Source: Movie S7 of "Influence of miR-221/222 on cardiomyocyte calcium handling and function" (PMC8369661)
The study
The authors transfect cultured heart muscle cells with mimics of the microRNAs miR-221 or miR-222, or with a control mimic, and test calcium handling and spontaneous beating, with and without the β-adrenergic agonist isoprenaline (ISO).

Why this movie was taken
It belongs to a set comparing spontaneous contraction in control-mimic and miR-222 cultures, each filmed before ISO and at two times in ISO. This one is miR-222, first ISO recording. The cells are a monolayer from hearts of newborn wild-type C57BL/6J mice, about 7–8 days in culture; such cultures contain cardiomyocytes and also non-muscle cells such as fibroblasts. Single panel, unstained, brightfield, so grey levels report only cell shape and movement. Filmed at 37 °C about 2 to 2.5 min after the buffer was changed to 10 µM ISO. The paper states 30 s per recording (323 frames in this file, roughly 0.09 s apart if it spans the full 30 s). No clock or scale bar is visible in the frames shown.

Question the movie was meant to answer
Do cells in this field contract spontaneously in ISO, and if so where, how often and how regularly?

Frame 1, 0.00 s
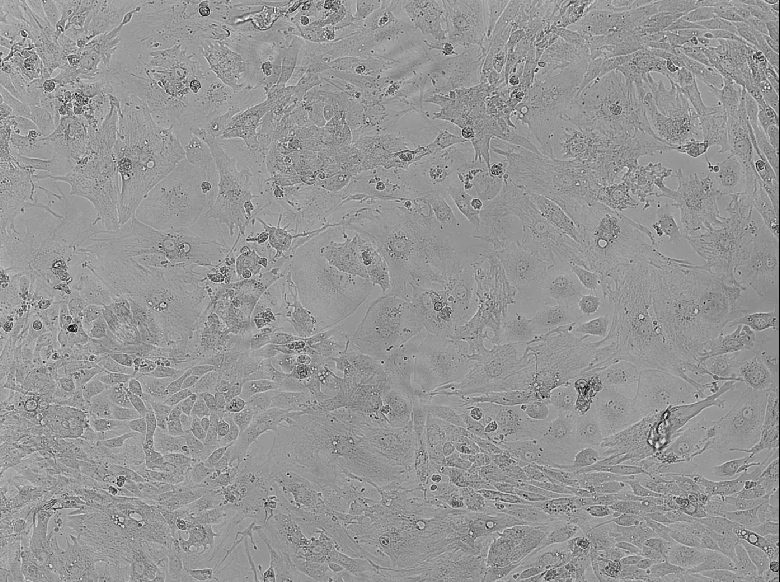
This is a mixed culture of newborn mouse heart cells, in which cardiomyocytes can beat without a pacemaker or nerve. In such cells, spontaneous depolarisation opens L-type calcium channels, and the entering calcium triggers ryanodine receptors to release more from the sarcoplasmic reticulum. Calcium binds troponin and the sarcomeres shorten, then SERCA and Na/Ca exchange clear it and the cell relaxes. Gap junctions can pass excitation to neighbours, while fibroblasts, which do not contract this way, can be tugged along passively. ISO normally raises cAMP and PKA activity, which increases calcium entry and speeds its reuptake, so beats usually become faster and stronger. The experiment asks whether cells given miR-222 still beat under that drive.

The cells are attached and form a nearly continuous but uneven layer. Compact polygonal cells pack together in the close-up, elongated cells align in bundles, and very thin, widely spread cells fill the spaces between. Rounded, granular bodies on top are probably dying cells or remnants. Shape alone cannot separate myocytes from fibroblasts here: the thinnest, clearest cells are probably non-muscle, but broad granular cells could be flattened myocytes. Cell contacts offer possible routes for coupling, but one still frame cannot show whether any cell is contracting or relaxed; repeated, local shortening in later frames would.

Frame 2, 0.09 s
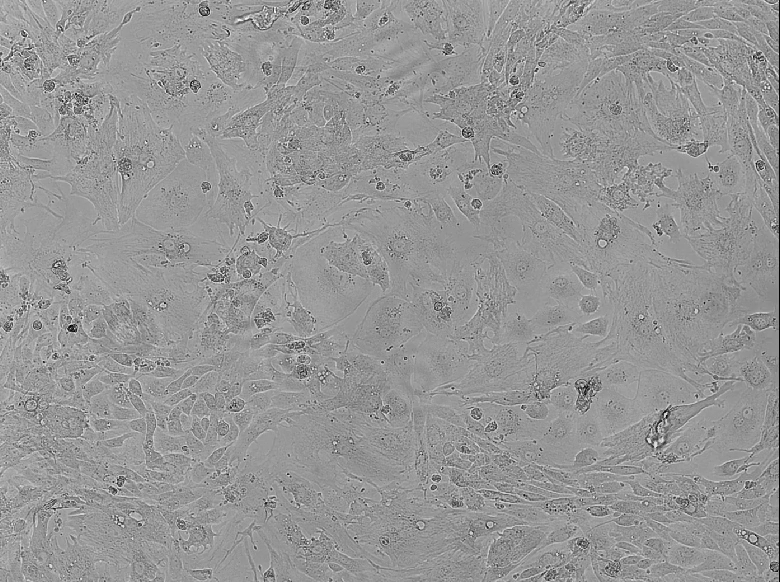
Part of the layer is relaxing from a beat as the recording opens. The tapered cell carrying the refractile body is shortened in the first frame and has lengthened again 0.09 s later, carrying the refractile body back with it. A star-shaped granular cell, several broad granular cells and the narrow cell reaching toward the granular clump let go in the same step. The polygonal patch does not move.

The relaxation means calcium has just been pulled off troponin, by SERCA into the sarcoplasmic reticulum and by Na/Ca exchange out of the cell. Cells far apart let go together, which suggests a shared excitation rather than one cell pulling on its neighbours, though one step cannot show a rhythm. So at least some myocytes here contract in ISO; nothing yet bears on miR-222.

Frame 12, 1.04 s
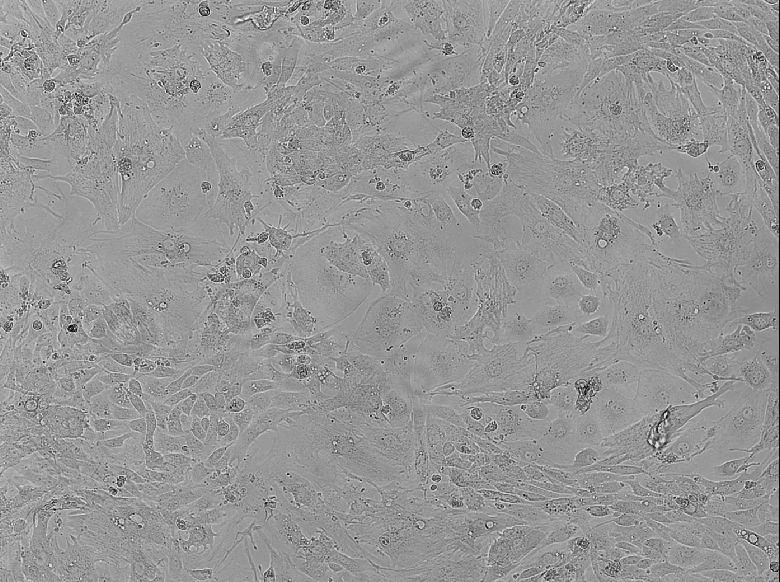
Myocytes at many sites contract together, once at about 0.4 to 0.5 s and again as this interval ends. The tapered cell draws its two halves toward its middle and carries the refractile body with it. A broad, vacuole-bearing cell beside the polygonal patch, a band of cells further along the same side, and scattered broad granular cells twitch with it. The shift is small, at most a few per cent of the tapered cell's length, so it is easily missed by eye.

The beats are not quite simultaneous. At the second one, a granular group around rounded bodies at the edge of the field shortens at 0.94 s, the vacuole-bearing cell at 1.04 s and the tapered cell between 1.04 and 1.13 s. That order suggests excitation travelling from the edge group through gap junctions, although these times are close to the frame spacing. Beats roughly 0.6 s apart fit myocytes with ISO raising their rate. The polygonal cells and the long cell threading between them stay still.

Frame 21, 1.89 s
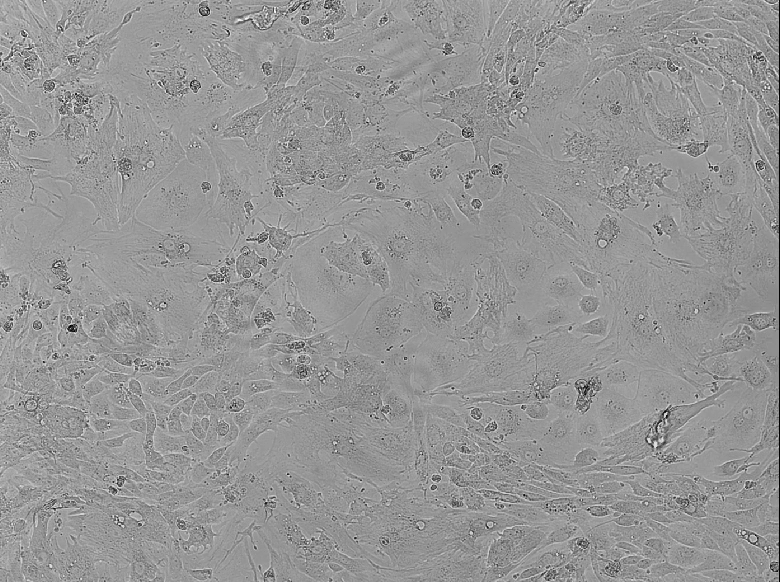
The coupled myocytes relax, contract once more at about 1.5 s and are relaxed again by 1.89 s. The edge group shortens first, at 1.41 s, then the vacuole-bearing cell and the tapered cell about 0.1 s later, so the sequence of the previous beat repeats. Many small sites between them twitch in step, which argues for conducted excitation, because a passive tug would fade with distance.

The star-shaped granular cell contracts at 1.70 s, when the shared beat is already over. It therefore probably has its own pacemaker and poor electrical contact with the rest. The polygonal cells keep their borders even though the vacuole-bearing cell beside them beats, so they neither contract nor are pulled noticeably.

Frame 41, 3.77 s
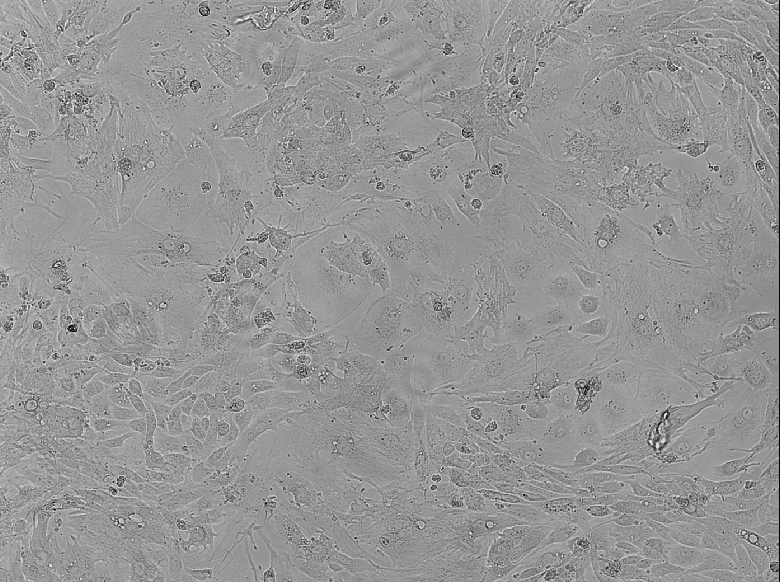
The coupled myocytes beat four times in this stretch, with the tapered cell shortening at about 2.17, 2.74, 3.21 and 3.77 s. The last frame catches most of them contracted. Intervals of about 0.5 to 0.6 s give close to two beats per second. Each time the edge group shortens 0.1 to 0.2 s ahead of the tapered cell, so it probably leads, or lies nearest to a pacemaker outside the field.

ISO raises cAMP and PKA activity, which speeds spontaneous depolarisation and makes more calcium available per beat, so a quick, repeated rhythm is what a responsive culture should show. The same field filmed before ISO beat about once a second, so the rate is consistent with an ISO response. The star-shaped cell contracts at 2.45, 2.92, 3.30 and 3.77 s, out of step for the first two beats at least, and its own intervals are shortening. The granular clump hardly moves, so it is not itself a beating cell.

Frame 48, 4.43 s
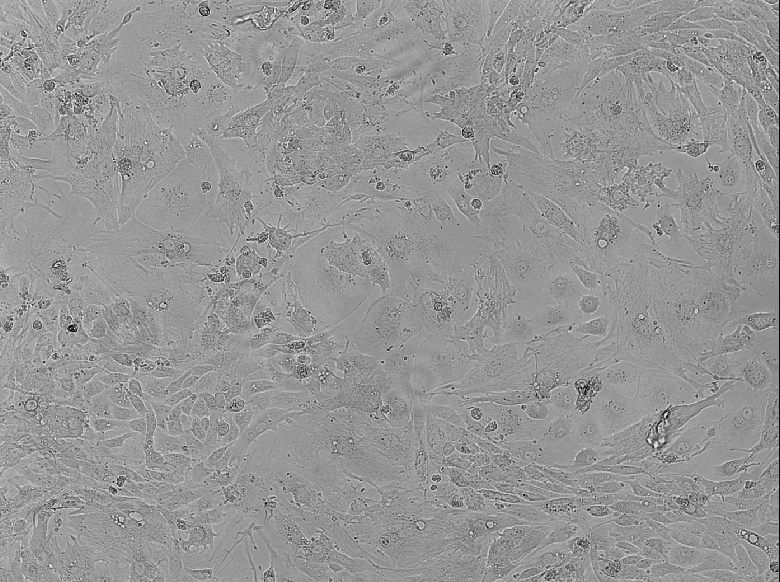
The coupled myocytes relax from the beat at 3.77 s and complete another one. The edge group shortens at 4.15 s, the vacuole-bearing cell at 4.25 s and the tapered cell at 4.34 s, and by 4.43 s most of the shortening is gone. The change in the refractile body is part of this: it is carried by the cell under it as the cell's two halves draw together.

The orderly delay of about 0.1 s from each site to the next is far too slow for a mechanical pull through a continuous layer, so excitation is probably passing from cell to cell along an indirect path. In rat cultures rich in fibroblasts, conduction survives because myocytes link into branching networks (PMC6438583); something similar may be happening here. The star-shaped cell contracts at 4.15 s and again at 4.43 s, sooner than the others.

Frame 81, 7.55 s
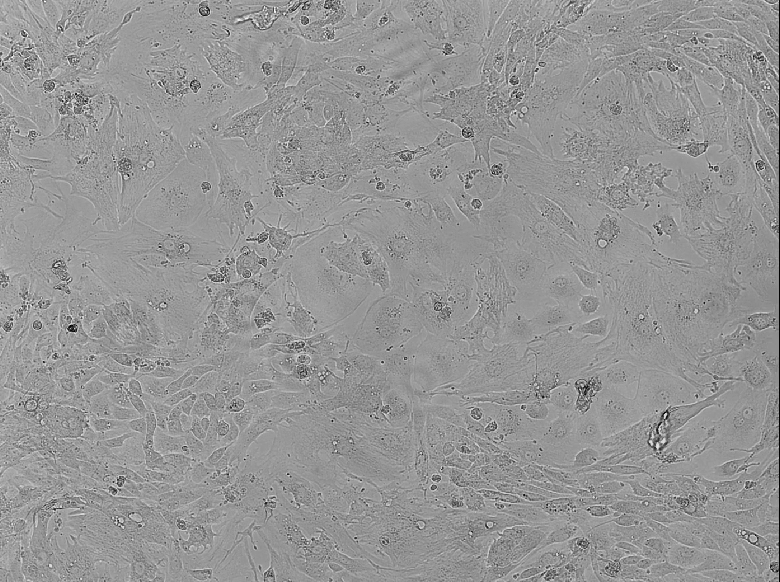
Conduction across the layer now fails from time to time. The edge group beats six times, about every 0.5 to 0.6 s, but the tapered cell follows only four of these, at 5.38, 6.04, 6.51 and 7.55 s. After the edge group's beats at 4.62 and 6.79 s the tapered cell stays relaxed, so it twice waits about 1.04 s. At the first failure the vacuole-bearing cell gives only a weak twitch, which places the break between the edge group and the rest.

One beat that does get through arrives late, about 0.28 s after the edge group's. A weak link between cells, where few gap junctions or a stretch of non-muscle cells leave too little current to excite the next myocyte, would produce such delays and dropped beats, especially at the higher rate that ISO brings; that is probably the cause, but no voltage is recorded. The star-shaped cell meanwhile twitches rapidly and irregularly, three to four times a second, and its twitches become smaller.

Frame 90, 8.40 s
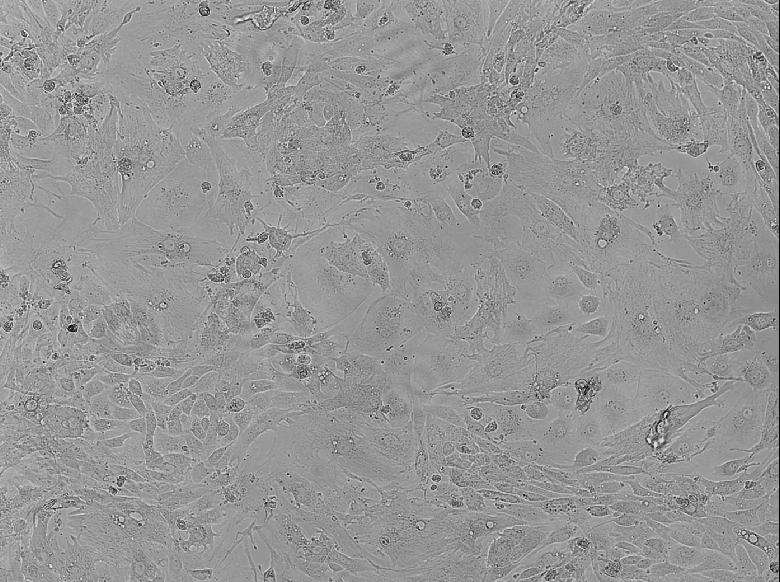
The coupled myocytes relax from the beat at 7.55 s and contract again once, at about 8.02 s, roughly 0.1 s after the edge group. By 8.40 s the edge group has begun its next shortening while the vacuole-bearing and tapered cells are still relaxed.

Each twitch is brief, rising and falling within about two frames. Across this recording its width at half height is close to 0.12 s, against about 0.2 s in the same field before ISO, although both are near what this frame rate can resolve. PKA phosphorylation of phospholamban lifts the brake on SERCA and speeds relaxation in β-adrenergically stimulated myocytes (PMC8333238), so quicker calcium clearance is a likely reason; a faster rate can also shorten twitches by itself. The star-shaped cell keeps up its fast, irregular twitching.

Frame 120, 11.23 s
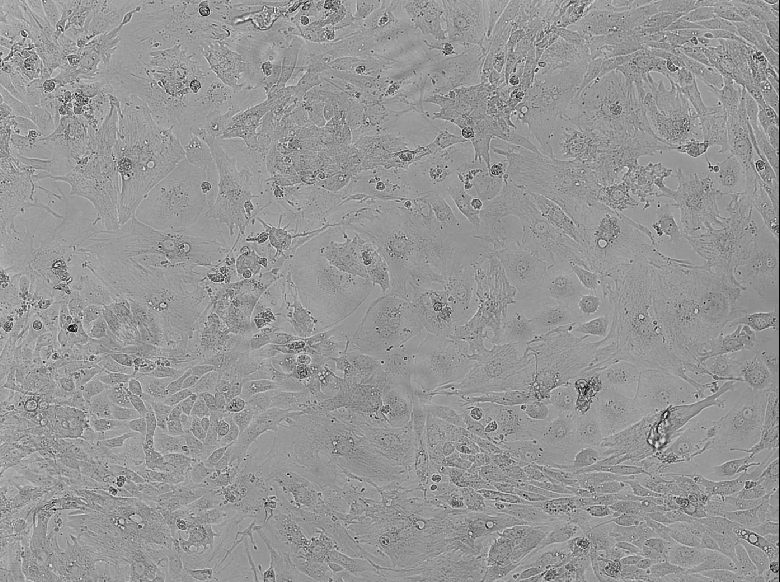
The coupled myocytes beat four times, the tapered cell shortening at about 8.68, 9.15, 9.81 and 10.75 s, and a fifth shortening is under way as the interval ends. The rhythm slips because the edge group fires twice in quick succession, at 9.53 and 9.81 s, only 0.28 s apart. The tapered cell answers with a single beat, then both wait until the edge group fires again at 10.66 s.

The cells downstream were probably still refractory when the extra beat arrived, because their sodium and calcium channels had not recovered. The extra beat could be an early spontaneous discharge, which β-adrenergic calcium loading favours, or excitation returning from the cells it had just activated. The pause after it, about 0.85 s in the edge group, suggests that the early beat reset the leading pacemaker. The star-shaped cell goes on twitching fast and out of step.

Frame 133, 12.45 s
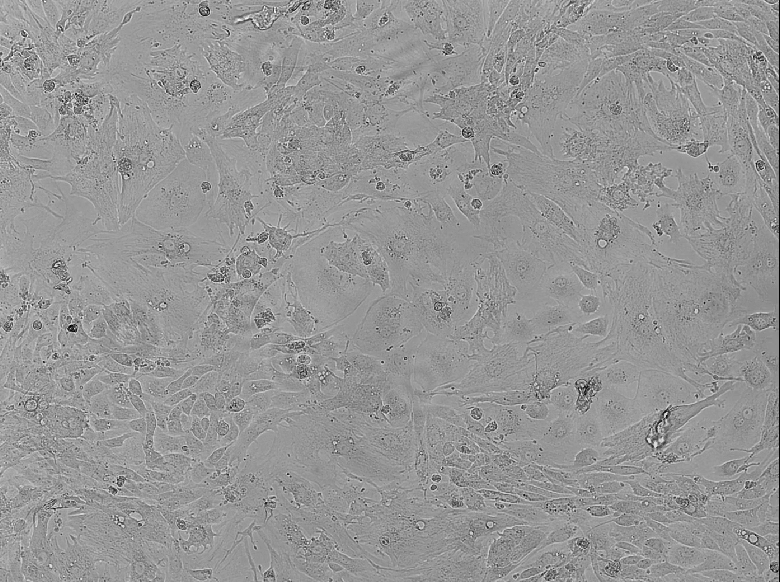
The coupled myocytes relax and beat once more in order: the edge group at 11.79 s, the vacuole-bearing cell at 11.89 s and the tapered cell at 11.98 s. The edge group shortens again at 12.26 s, but neither of the other two has contracted 0.19 s later, so this beat is probably blocked as some earlier ones were.

The polygonal cells and the long cell threading between them keep their borders throughout, right beside the beating vacuole-bearing cell. They behave like attached non-muscle cells, whose actomyosin tension usually changes over minutes, and they may help to isolate the beating sites from one another. The star-shaped cell contracts at 11.51, 11.98 and 12.36 s, on its own schedule.

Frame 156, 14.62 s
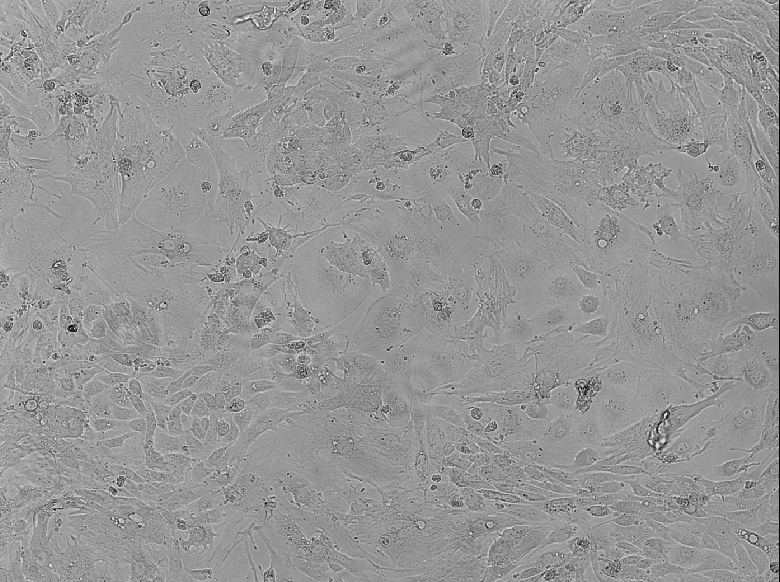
The coupled myocytes beat four times, the tapered cell shortening at about 12.83, 13.58, 14.15 and 14.62 s, each time 0.1 to 0.2 s after the edge group. No beat is dropped here. The intervals shorten from 0.75 to 0.47 s, so the rhythm is variable even when conduction holds, because the edge group itself fires unevenly.

The star-shaped cell stops. It contracts at 12.83 and 13.30 s and then lies still for the rest of the interval, after roughly nine seconds of rapid twitching. Fast firing loads a cell with sodium, and in cardiac pacemaker tissue the stronger Na/K pumping that follows can hold firing down for a while; exhausted or overloaded calcium stores are another guess. Its neighbours keep beating, so neither ISO nor the culture has failed as a whole.

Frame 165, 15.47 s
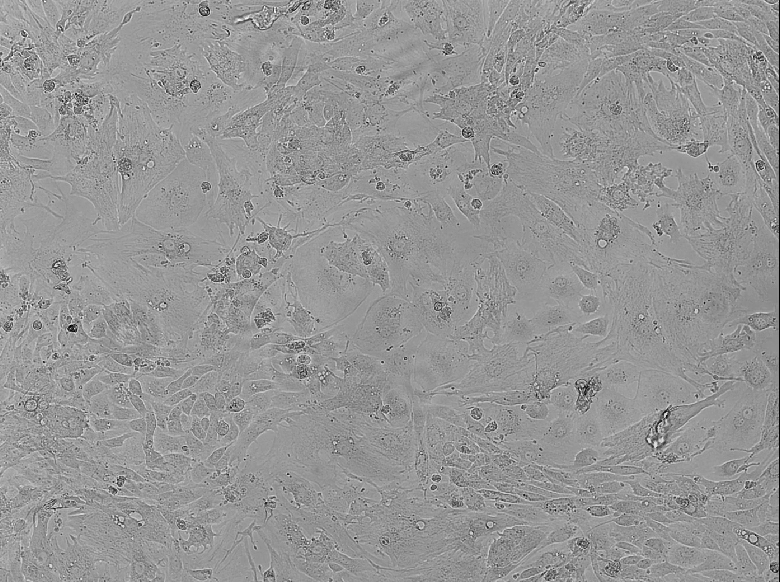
The coupled myocytes relax and make one full beat: the edge group at 15.00 s, the vacuole-bearing cell at 15.09 s and the tapered cell at 15.19 s. The tapered cell's interval from its last beat is about 0.57 s, the commonest one in this rhythm. A spread cell near the field's far corner, which usually joins, hardly moves this time, so not every site takes part in every beat.

The star-shaped cell stays still. ISO can also make the sarcoplasmic reticulum leak calcium as waves, because β-adrenergic drive increases release through ryanodine receptors (PMC3911966). Such waves would make part of a cell ripple irregularly, as opposed to the whole-cell twitches seen at the coupled sites. This cell's earlier irregular activity might have come from them, but brightfield cannot show calcium.

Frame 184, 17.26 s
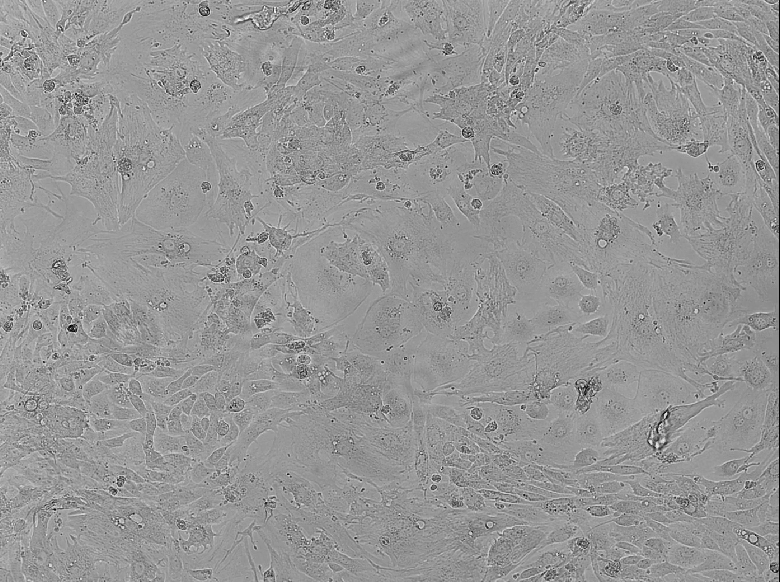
The tapered cell beats at about 15.75, 16.79 and 17.26 s, while the edge group beats four times. The edge group's contraction at 16.13 s gets no answer, leaving the tapered cell a gap of 1.04 s, twice the edge group's own interval. The vacuole-bearing cell also misses that beat, so the failure again lies between the edge group and the rest.

The gap therefore comes from conduction and does not mean that the tapered cell has slowed its own pacemaker. In HL-1 cells miR-222 mimics lower L-type calcium current by acting on the channel transcript Cacna1c (PMC7058603). Less of this current could make transmission between weakly joined myocytes less secure, but so could fibroblasts between them; this movie has no control and cannot choose. The star-shaped cell remains still.

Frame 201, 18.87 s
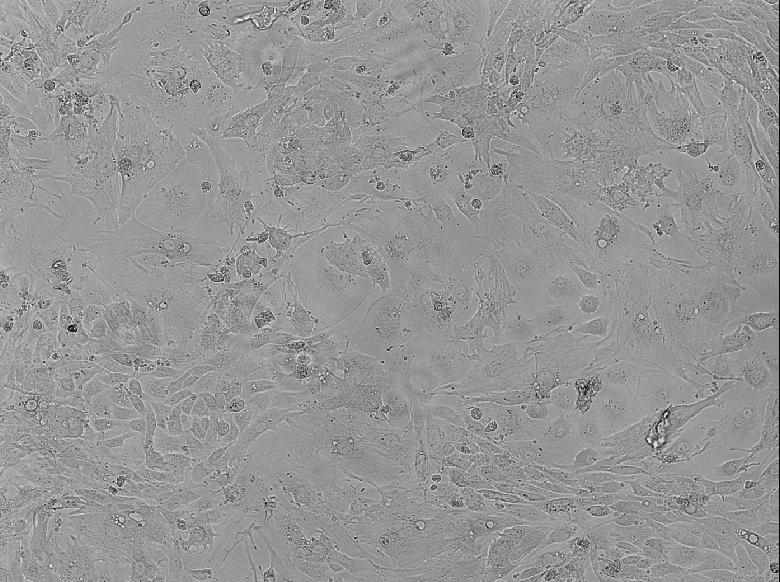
The coupled myocytes beat at about 17.92 and 18.49 s, following edge-group beats at 17.74 and 18.30 s. The last frame shows the delay directly: at 18.87 s the edge group is shortened, while the tapered cell is relaxed and the vacuole-bearing cell has barely started.

After each twitch the cells return to the same resting shape, so calcium is being cleared fully enough between beats. Strong β-adrenergic drive can overload myocytes and lock their sarcomeres short in contracture, but nothing here suggests that in the beating cells. The star-shaped cell has also kept its spread outline while still, so its silence looks like a failure to fire and not a contracture.

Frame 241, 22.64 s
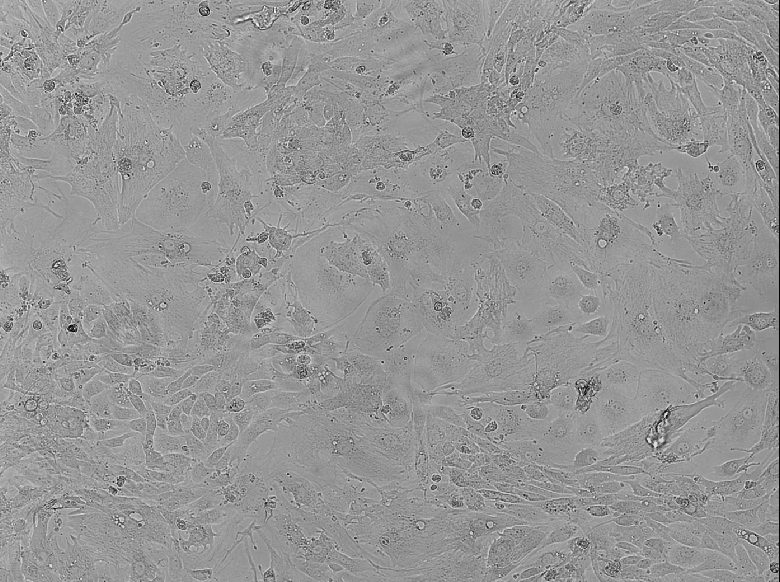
The tapered cell shows its longest pause so far. It beats at about 18.96, 19.43 and 20.00 s, then not again until 21.79 s, a gap of almost 1.8 s. The edge group continues at 20.28 and 20.75 s, but the vacuole-bearing cell answers only weakly and the tapered cell not at all. The edge group then pauses for about 0.85 s, and its next beat, at 21.60 s, gets through. Its following beat, at 22.07 s, again draws only a weak twitch from the vacuole-bearing cell.

Two blocked beats and a pause in the source therefore add up to one long silence. The weak twitches could be partial activation of the vacuole-bearing cell or a passive pull from active neighbours. The first beat after the pause spreads to the whole network, as expected if rest lets channels recover. The star-shaped cell contracts at 21.51 s, its first beat in more than eight seconds, just before the network recovers, so chance timing is possible. The polygonal patch stays still.

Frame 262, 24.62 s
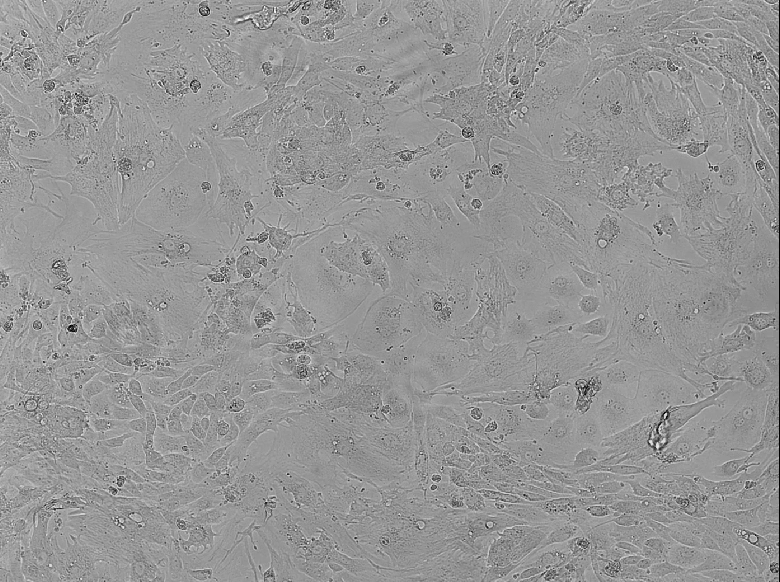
The coupled myocytes beat at about 22.83, 23.68, 24.15 and 24.62 s, so the last frame catches the tapered cell contracted. The first gap, 0.85 s, follows another edge-group beat, at 23.02 s, that the rest do not answer. The next three edge-group beats all get through, 0.1 to 0.2 s before the tapered cell shortens. The star-shaped cell contracts on its own at about 23.3 and 23.9 s.

The unanswered beat comes only about 0.2 s after the previous contraction of the tapered cell. Cells that had just fired were probably still refractory, which would explain this failure without any loss of excitability. β-adrenergic receptors lose some of their coupling to cAMP within minutes of strong stimulation in other cells, but the rate here remains brisk two to three minutes into ISO, so no such fading is visible.

